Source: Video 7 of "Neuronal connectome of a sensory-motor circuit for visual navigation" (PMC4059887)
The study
The authors use serial-section electron microscopy to map the neurons and synapses linking the eyes to muscles and ciliated cells in the larva of the marine annelid Platynereis dumerilii. They combine this with laser eye ablation and behavioural tests to ask how light controls swimming.

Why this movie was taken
It is part of the basic description of light behaviour in freely swimming larvae. The larvae are 4 days old, from a laboratory breeding culture; no ablation or drug is mentioned. At this age they swim with cilia, have longitudinal trunk muscles, and carry four pigmented eyes on the head. The movie is a single greyscale view with no fluorescent marker. White stimulus light comes from one side and its direction is changed by 180 degrees during the clip. A white bar at the edge of the frame marks the side the light comes from (right edge in the first frame, left edge in the last). Frames are 0.066 s apart, 31 frames, about 2 s in all. No scale bar is given.

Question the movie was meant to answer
What, if anything, do the larvae do in swimming direction and body posture when the light direction is reversed?

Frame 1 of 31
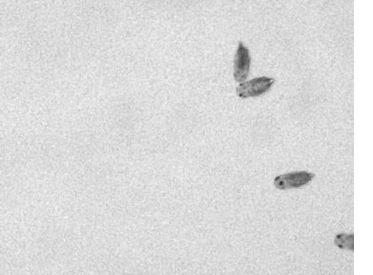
These are four-day-old *Platynereis* larvae, each a small swimmer that couples two kinds of effector to its head eyes. Bands of beating cilia push the body forward head first, while longitudinal trunk muscles can shorten on one side and bend the trunk, like a rudder. The four eyes pair photoreceptors with shading pigment, so each samples light from a limited direction. The study's connectome work traces a path from photoreceptors through interneurons to motor neurons that reach the muscles, so unequal light on the left and right eyes could become unequal muscle tension. Reversing the light suddenly changes which eyes are lit, and tests whether the larvae steer with their bodies.

Light now comes from the side behind most of the animals. Dark eye pigment marks the broad head, and three larvae, including one partly out of view, point the head away from the light with the tapered tail toward it. A fourth lies roughly crosswise to the light, its head close to a neighbour's. That orientation suggests negative phototaxis, although a single frame cannot show swimming direction. The fully visible trunks are nearly straight, so no strong one-sided contraction is evident. The cilia are not resolved, so their beating will have to be inferred from displacement.

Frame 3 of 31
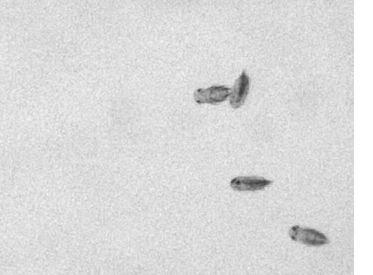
The larvae are swimming head first, away from the light, which confirms the negative phototaxis their posture suggested. The three aligned animals each advance about one body length in 0.13 s. Such smooth travel with nearly straight trunks fits propulsion by unresolved ciliary bands rather than by body undulation. With the light behind them, left and right eyes are probably lit fairly evenly, giving the trunk muscles little reason to pull unequally.

Even so, all three swing slowly in the same rotational sense, by roughly 4 to 6° per interval, while the light is still steady. This is probably wobble of helical swimming or a gentle curve, and it sets a baseline that any response must exceed. The middle larva also shifts its eye spots and narrows in profile, so it is probably rolling about its long axis.

The crosswise larva swims more slowly across the beam, passing its neighbour at what is probably a different depth. Its trunk now looks slightly curved, hollow on the side away from the light, with its head tilting that way. That could be an early steering contraction, but roll into side view or the neighbour's wake could also explain it. The light has not yet switched.

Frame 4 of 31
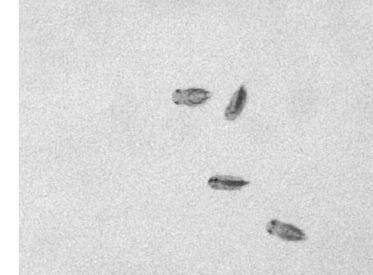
The stimulus has just reversed, so the larvae are now swimming head first toward the light they would normally avoid. The three aligned animals each cover a little over half a body length in 0.066 s, about the same pace as before, with no obvious new bend. Each axis rotates only some 3 to 4°, continuing the slow drift already present under the old light. Ciliary thrust has therefore not visibly paused, and no muscle response to the reversal is apparent. At most one frame interval has passed since the switch, probably too little for phototransduction, synaptic relay and muscle shortening to produce a visible bend.

The new light strikes the heads nearly from the front, so the eyes' illumination must have changed, but left-right contrast may be weak until a larva veers off axis.

The crosswise larva keeps turning its head away from the old light side, now toward the new source, by about 10°. This continuing turn favours steering begun before the switch, although passive rotation remains possible.

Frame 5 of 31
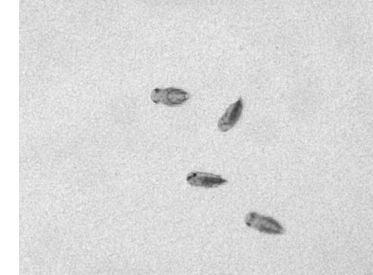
The larvae are still running on their earlier swimming programme, up to about 0.13 s after the reversal. The three aligned animals again advance roughly half a body length toward the new light, so ciliary thrust continues at about the same pace, with no visible startle or arrest. Their trunks remain nearly straight, showing no strong one-sided contraction.

The middle larva's eye spots separate, which supports rolling about its long axis. Its head tips about 3° further and the leading larva's about 6°, while the rearmost hardly changes. These rates are no faster than the drift seen before the switch, so they are probably ordinary wobble rather than a response. In a head-on beam, such rolling and small deviations would probably help create the left-right contrast that the eyes need for steering.

The crosswise larva swings its head several degrees further toward the new source while gliding forward more slowly. Because it continues an earlier turn, now in the wrong direction for light avoidance, it probably reflects steering begun under the old light or passive rotation, rather than a response to the new beam.

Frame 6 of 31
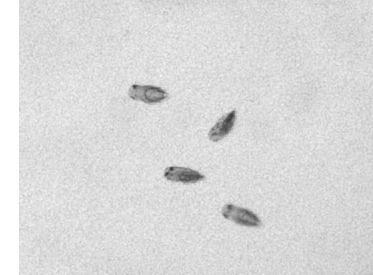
The larvae still have not turned away from the new light, 0.13 to 0.2 s after the reversal. The three aligned animals each move a little over half a body length toward the source, so their cilia are still delivering roughly the same thrust, with no arrest. No trunk shows the pronounced one-sided hollow expected if longitudinal muscles on one flank were shortening strongly.

The middle larva's two eye spots lie further apart and its trunk looks broader, continuing the roll inferred earlier. Its axis and the rearmost larva's tip only about 2°, the leading larva's about 5°. All this is in the sense, and within the pace, of the drift that preceded the switch, so it gives no evidence of steering yet.

The crosswise larva turns about 7° more toward the source while still travelling more slowly. This sustained turn in the wrong direction still looks like carry-over from before the switch. The delay probably includes both neural processing and the time needed for enough left-right light contrast to develop.

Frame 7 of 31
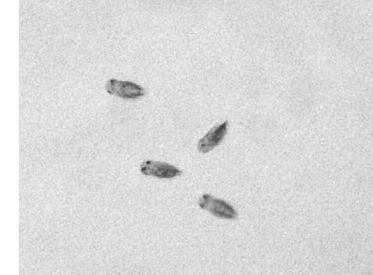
The larvae are still swimming toward the light they should avoid, 0.2 to 0.26 s after the reversal, so steering has not yet overridden their old course. The three aligned animals again cover about 0.6 of a body length, which means ciliary thrust continues undiminished. Their trunks stay nearly straight, with no flank clearly shortened.

Each of the three is now angled slightly off the beam to the same side, and the leading and rearmost larvae tip only a few degrees further. That is within the wobble of a rolling swimmer, but even a small offset would probably light one side's eyes more than the other's, the input the muscle circuit needs. The leading larva's gut outline fades while its eye spots shift, consistent with roll or a change of depth.

The crosswise larva advances about 0.4 of a body length and turns only some 3 to 4° more toward the source. Its carry-over turn may be slowing, though one interval cannot establish that.

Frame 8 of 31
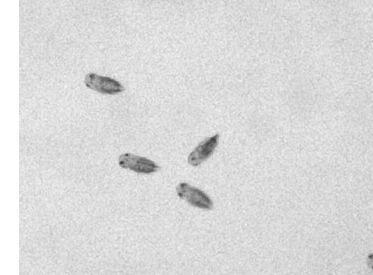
The three aligned larvae are drifting further off the beam axis, though they are still swimming toward the new light about 0.26 to 0.33 s after the reversal. Each advances roughly 0.55 to 0.6 of a body length, so ciliary thrust is maintained. Each tilts about 4 to 6° further to the same side. Since a similar drift was present before the switch, its persistence does not itself show steering, and helical swimming remains a good explanation; only the middle larva has quickened slightly. The trunks still lack a clear one-sided hollow, so any longitudinal muscle contraction must be weak. As the heads leave the beam axis, left-right eye contrast should grow and could start or reinforce a turn.

The crosswise larva glides about 0.4 of a body length but hardly rotates, and its trunk, slightly curved until now, has straightened. Its carry-over turn toward the source is therefore ending, about when a first response might be expected. Lit obliquely rather than head-on, it probably had a strong left-right contrast from the start. The head of another larva enters at the edge away from the light, too little of it visible to judge posture.

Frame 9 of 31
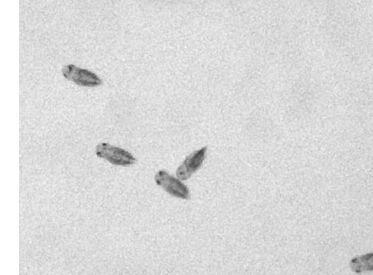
The three aligned larvae are continuing their gradual veer, 0.33 to 0.4 s after the reversal, while still swimming toward the light. Ciliary thrust is unchanged, as each again covers a little over half a body length, and each body axis tilts about 4 to 5° further to the same side, still close to the pace seen before the switch. Because the paths now run obliquely to the beam, the heading itself is shifting. No trunk shows a deep one-sided hollow; if longitudinal muscles are steering, their contraction is still slight. The middle larva's head looks canted toward the turn, but roll could produce that too.

The crosswise larva advances almost half a body length and no longer turns toward the source; if anything its axis swings back by 2 to 4°. Its carry-over turn appears to have ended. Its head is now beside the rearmost larva's flank, yet neither is visibly deflected. The newcomer, head now in view with two eye spots, also swims toward the light but tilts slightly the other way, which makes one uniform current a weaker explanation for the shared veer.

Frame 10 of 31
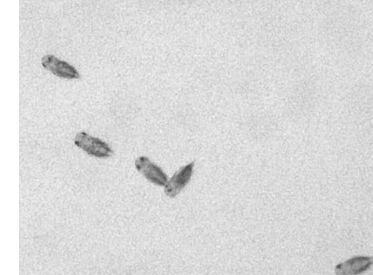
The veer is starting to look like real steering, 0.4 to 0.46 s after the reversal: the leading and middle larvae rotate about 6 to 7° further to the same side and the rearmost about 5°, slightly faster than their drift before the switch. All three still move a little under 0.6 of a body length, so ciliary thrust continues and the heading changes without slowing the animal. The middle larva's eye line remains canted into the turn relative to its trunk, and the trunk itself now curves weakly the same way. This could be a weak longitudinal muscle contraction on the inner flank, although roll could mimic it and no deep hollow has formed.

The crosswise larva holds its pace and its axis swings back only a few degrees from the source, its head now meeting the rearmost larva's tail without visible deflection, so the two probably pass at different depths. The newcomer, now almost fully in view, looks slightly arched with its head angled the opposite way, possibly an early bend. Opposite turns would fit each animal steering individually rather than being carried by a shared current.

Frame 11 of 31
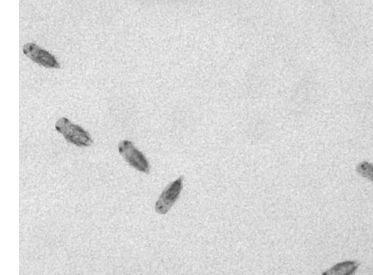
All the trackable larvae are now turning away from the beam axis, each toward the side it was already angled, 0.46 to 0.53 s after the reversal. The middle larva turns fastest, about 8°, twice its rate before the switch; the rearmost turns about 6° and the leading one only about 3°. Each still moves a little under 0.6 of a body length, so cilia keep pushing as the heading changes. The middle larva's head stays canted into the turn, with a notch where it meets the trunk. One-sided longitudinal muscle contraction is now more plausible there, although roll may exaggerate the shape; the other two show no definite inner-flank hollow.

The crosswise larva clears its neighbour's tail and swings another few degrees away from the source, so its avoidance turn is probably under way. Its opposite turn argues against a shared current and fits each animal probably steering by which side's eyes are brighter. The arched newcomer's head leaves view, and another larva enters head first, angled toward the light like the aligned three.

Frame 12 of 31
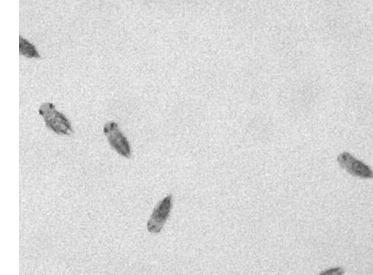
The larvae are now turning decisively off the light axis, 0.53 to 0.6 s after the reversal, with no visible braking. The middle and rearmost larvae both speed up their turns, to about 10 to 11°, more than twice their drift before the switch. Each still advances a little over half a body length, so the cilia keep driving while the heading swings, and less of each stroke carries the animal toward the source.

The middle larva's head cants further into the turn, with a clear notch at the neck. Both eyes are well separated, which suggests a broad, roughly dorsal or ventral view, so the cant is probably a true sideways bend rather than an effect of roll. One-sided longitudinal muscle shortening would produce it. The rearmost larva turns as fast with a nearly straight trunk, so its bend may be slight or hidden by view angle.

The crosswise larva turns another 6° or so away from the source, supporting the start of avoidance. The leading larva's head leaves view, and the newest arrival still heads obliquely toward the light.

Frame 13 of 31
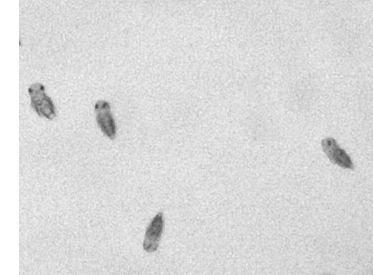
The larvae are now steering hard, with headings closer to crosswise than toward source, 0.6 to 0.66 s after the reversal. The middle larva speeds its turn to roughly 16° and the rearmost to about 14°, yet both still move more than half a body length, so ciliary thrust remains the motor.

The middle larva keeps its head canted into the turn with both eyes well separated, which supports a held sideways bend rather than a passing effect of roll. Its neck is hollow on the flank away from the light, where longitudinal muscles are probably shortened. Bending away from the lit eye would require that eye to favour contraction on the opposite side. The rearmost larva shows a much weaker cant.

The newest arrival turns nearly 15°, though it still points obliquely toward the light, and develops a neck notch on its shaded flank, so it probably uses the same bend. The crosswise larva also turns about 10° further from the source, with little visible bend.

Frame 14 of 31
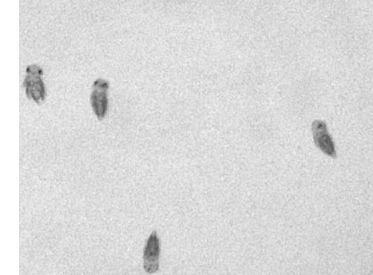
The middle and rearmost larvae have swung broadside to the light, and their heads are leading the trunks past perpendicular, 0.66 to 0.73 s after the reversal. They and the newest larva each turn about 18 to 21°, the crosswise larva about 13°. All still move roughly half a body length, so ciliary thrust persists, though the middle larva covers about 15% less ground than before.

In the middle and rearmost larvae, the line between the eyes now tilts so that the head faces slightly away from the source, while the trunk lags behind. The rearmost, earlier only weakly canted, now has a hollow neck on its shaded flank and both eyes visible. This strengthens the case for longitudinal muscle shortening there, with the bent body acting as a rudder.

Broadside posture should give the strongest left-right eye contrast, probably sustaining the turn. The newest larva, turning just as fast, is still short of broadside. The crosswise larva rotates in the opposite sense, yet also away from the light, which argues against a fixed turning handedness. Its trunk remains nearly straight, so any bend there is not evident.

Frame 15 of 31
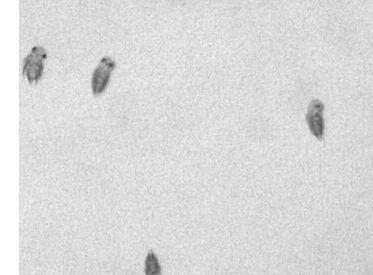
The two leading turners have now crossed the halfway point of avoidance, 0.73 to 0.8 s after the reversal: their motion has begun to carry them away from the source. The middle and rearmost larvae each turn slightly over 20°, a little faster than before, while still moving roughly half a body length, so ciliary thrust persists through the tight part of the turn.

In both, the line between the eyes is tilted well beyond the trunk axis and the neck stays hollow on the shaded flank. Longitudinal muscles there are probably holding their contraction, since the trunk swings round without the bend relaxing. The eye contrast that should sustain it remains, because the animals are still nearly broadside.

The newest larva also turns about 20° and now reaches broadside, one interval behind the other two. Its lag suggests that each larva runs its own turn. The crosswise larva rotates slightly further from the light, its head out of view.

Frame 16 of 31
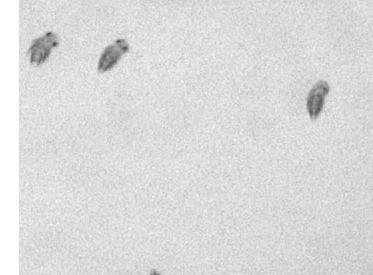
All three remaining turners are now on the escape side of perpendicular, 0.8 to 0.86 s after the reversal. The newest larva joins the other two, its head leading a visibly curved trunk past broadside, so the lag it showed has amounted to a delayed version of the same turn. Each swings about 20 to 24° again and still covers roughly half a body length, with an increasing share of it carrying the middle and rearmost larvae away from the source. The middle larva now moves some 20% less per interval than before its turn, so its cilia keep pushing but its forward progress is somewhat reduced.

The middle larva holds its head about 20 to 25° ahead of its body axis, which fits sustained longitudinal muscle shortening on the shaded flank. Its trunk also looks shorter and broader. Roll into a dorsal or ventral view probably explains much of the width, which has grown steadily since the switch; contraction on both sides or tilt out of the focal plane could add to the shortening. The rearmost larva's trunk is curved as much as before, so it too is still holding its bend. The crosswise larva has almost left view.

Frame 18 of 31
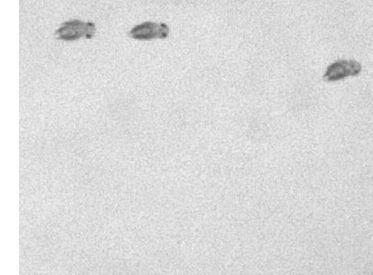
The middle and rearmost larvae have reversed course and now swim almost directly away from the light, about 0.9 to 1.0 s after the switch. Each swung roughly 45° in two intervals, sustaining the pace of 20 to 25° per interval reached earlier, while still travelling about half a body length per interval on ciliary thrust.

Although their overall heading is now the escape heading, both bodies are still bent. The middle larva's head points just past the escape axis while its trunk lags behind, in nearly as strong a curve as at broadside; the rearmost has its eye line almost square to its overall axis but keeps an arched trunk. Longitudinal muscles on the inner flank are therefore probably still shortened. With light behind, left and right eyes are probably lit more evenly again, so the drive to that flank should be falling, but the bend has not yet followed. A body still bent like this should go on turning.

The newest larva, still about 15° short, also keeps its head bent ahead of its trunk and its inner flank hollow. Its timing fits bending tied to each animal's own heading, though a fixed-duration contraction begun later would look similar.

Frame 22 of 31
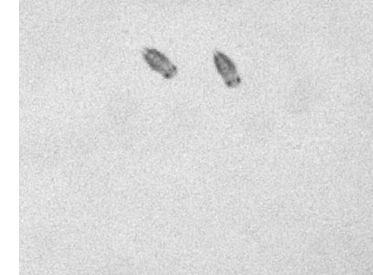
The larvae have overshot the straight escape course, 1.0 to 1.25 s after the reversal. The middle and rearmost larvae keep rotating in the same sense, ending roughly 40° and 60° beyond it. Both still swim away from the light at over half a body length per interval, and the middle larva has regained its earlier speed, so ciliary thrust is steady. The newest larva completes its reversal and leaves view.

The bend is what carries them past the axis. Both trunks stay visibly arched through the first half of this interval and then straighten. Rotation fades with the curve, from nearly 20° per interval to almost nothing in the middle larva, which is now straight, and to about 10° in the rearmost, which keeps a slight curve. The longitudinal muscles have therefore probably mostly relaxed, but late. Inertia carries so small a swimmer very little, so the extra turn more likely reflects slow muscle relaxation or lagging neural drive, with helical swimming perhaps adding to it.

The opposite eyes should now be brighter, but no clear counter-bend has appeared.

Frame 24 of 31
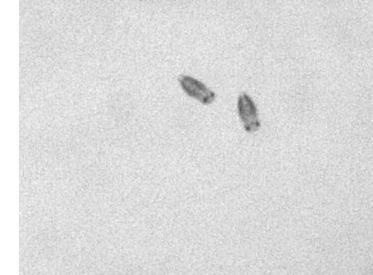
The two remaining larvae have settled into oblique escape courses that still carry them away from the light, about 1.25 to 1.4 s after the reversal. Each covers over half a body length per interval, so ciliary thrust is unchanged. The middle larva has stopped overshooting and begins to creep back, by only 2 to 3° per interval, to about 35° off the beam. Its trunk is almost straight, at most faintly curved toward the escape axis, so its left and right longitudinal muscles are probably nearly balanced, perhaps just starting to favour the other flank.

The rearmost larva turns a further 15° or so in the original sense, but more slowly, and ends more nearly crosswise. Its eye line has hardly rotated onward, and has even swung back slightly, while the trunk caught up and passed it, so the head now points a little toward the escape direction. This could be the first weak counter-bend, from longitudinal muscles shortening on the newly shaded flank. Roll is an alternative: the middle larva's eye line is also canted, with hardly any turn.

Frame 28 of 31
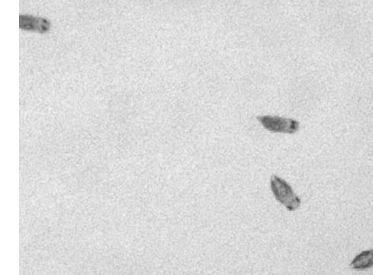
The larvae are now correcting their overshoot, steering back toward the escape heading about 1.4 to 1.65 s after the reversal. The middle larva's slow return accelerates to 25° over the interval, until it runs almost directly away from the light. The rearmost reverses its sense of rotation and recovers 20 to 25° but stays oblique. Each still covers about half a body length per interval, so the cilia keep pushing.

The rearmost larva's head stays canted ahead of its trunk, toward the escape side, while the trunk follows. This strengthens the case for longitudinal muscle shortening on the newly shaded flank. The middle larva's trunk also curves toward the escape side as its turn quickens, but its eye spots close up, so roll makes its bend harder to judge.

Of two newcomers, one swims in from the light side, almost straight away from it. The other enters visibly arched, its head bent toward the escape direction, and is already leaving view.

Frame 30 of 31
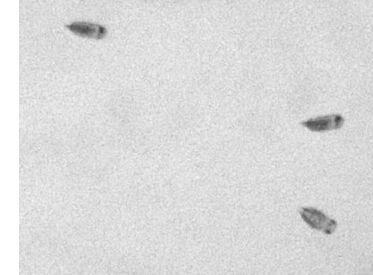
The larvae are homing in on the escape heading, 1.65 to 1.78 s after the reversal, with ciliary thrust steady at roughly half a body length or more per interval. The rearmost larva rotates back another 20° or so, to about 30° off the beam. It starts this stretch still curved toward the shaded flank and ends it with trunk and eye line nearly aligned, so the longitudinal muscle shortening there has probably almost relaxed. Both eyes stay well separated, making roll a poor explanation for the curve it held.

The middle larva also turns about 15 to 20°, passing just beyond the beam axis to the other side, and it remains slightly curved in the direction of this turn. Lag in the eye-to-muscle loop could cause this smaller overshoot, but its eye spots have merged, so it is probably rolling into side view and helical swimming could do the same.

The newcomer's eyes close up too, yet it holds a nearly straight course away from the light, faster than the other two. Roll therefore need not change heading, and a larva with light behind it can run without a marked bend.

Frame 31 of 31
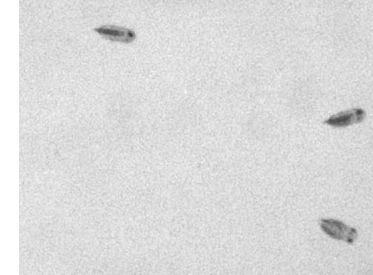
The larvae end the clip swimming away from the new light, up to about 1.85 s after the reversal, each still covering at least half a body length per interval on ciliary thrust. The rearmost turns another 6° back, to just under 25° off the beam. Its eye line is now nearly square to its trunk, so the steering bend has probably almost relaxed.

The middle larva veers about 8° further past the escape axis, to roughly 15° off. Its eye spots still largely overlap, so it is near side view after rolling, and helical swimming explains this drift at least as well as feedback overshoot. The newcomer runs straight, with no evident bend.

Overall, reversing the light redirected the larvae without stopping them: they bent, swung round, overshot and corrected while swimming. This fits cilia as the motor and longitudinal muscles as the rudder, though muscle activity and the role of the eyes are inferred here, not tested.

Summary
These larvae couple a ciliary motor to a muscular rudder. Cilia, inferred from smooth travel, pushed them head first while the trunk bent to set direction. In other work, the head eyes compare light on the two sides of the body and regulate trunk longitudinal muscles (PMC6019069).

Before the switch, three aligned larvae swam away from the light, already drifting slowly in one rotational sense, some 3–6° per interval. After the reversal (frame 4, about 0.2 s into the clip) they continued toward the new source with much the same drift for about 0.4 s. Turning clearly exceeded it by about 0.5 s. The crosswise larva stopped its earlier turn at about 0.3 s, then turned back away from the light. At 0.5–0.9 s, three larvae bent at the neck, hollow on the shaded flank, and swung through broadside at up to 20–25° or more per interval, the head leading the trunk. Two pointed almost directly away by about 0.9–1.0 s, still bent; the third followed later. The first two overshot as their bends relaxed, then turned back from about 1.25 and 1.45 s, ending within roughly 25° of the escape axis. Displacement stayed near half a body length per interval, so thrust never visibly stopped.

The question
The larvae reverse course to swim away from the new light, and bend the body as they turn. The movie answers this clearly for direction and posture, though with few animals. Frame 1 shows the original escape posture, frame 7 continued travel toward the new source, frames 12–16 turning with a bent neck, frame 18 the reversed heading with the body still bent, frame 22 straighter bodies beyond the escape axis, and frames 24–31 correction. Three larvae were seen to reverse; the leading and crosswise animals left view first. Muscle shortening is inferred from shape, and without ablation or an unswitched control, the movie cannot show which eyes or neurons drive it.

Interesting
1. Turning sense was not fixed. Aligned larvae turned the way they were already angled and drifting before the switch, while the crosswise larva rotated oppositely, also away from light. A small initial offset may choose the brighter eye and so the turn. Moderate confidence; few animals. Test: vary beam angle, track many larvae, and ablate eyes on one side.

2. Turning rate followed body curvature closely in the two larvae tracked longest, including the sign change during correction. Both overshot by about 40–60° because the bend outlasted arrival at the escape heading by about 0.2–0.3 s. The link between bend and turn is clear; whether slow relaxation or delayed neural drive prolongs the bend is not, and roll affects apparent curvature. Test: switch light off mid-turn, and image muscle calcium in tethered larvae during light steps.

3. The middle larva covered about 20% less ground per interval in the tightest part of its turn, then recovered; the rearmost slowed only slightly. Tilt out of the plane or drag on the bent body may explain this, but ciliary beating could also change, since motor neurons of the visual circuit innervate ciliated cells as well as muscles (PMC4477197). Low confidence. Test: film from two orthogonal cameras, measuring roll, flank lengths and ciliary beating.

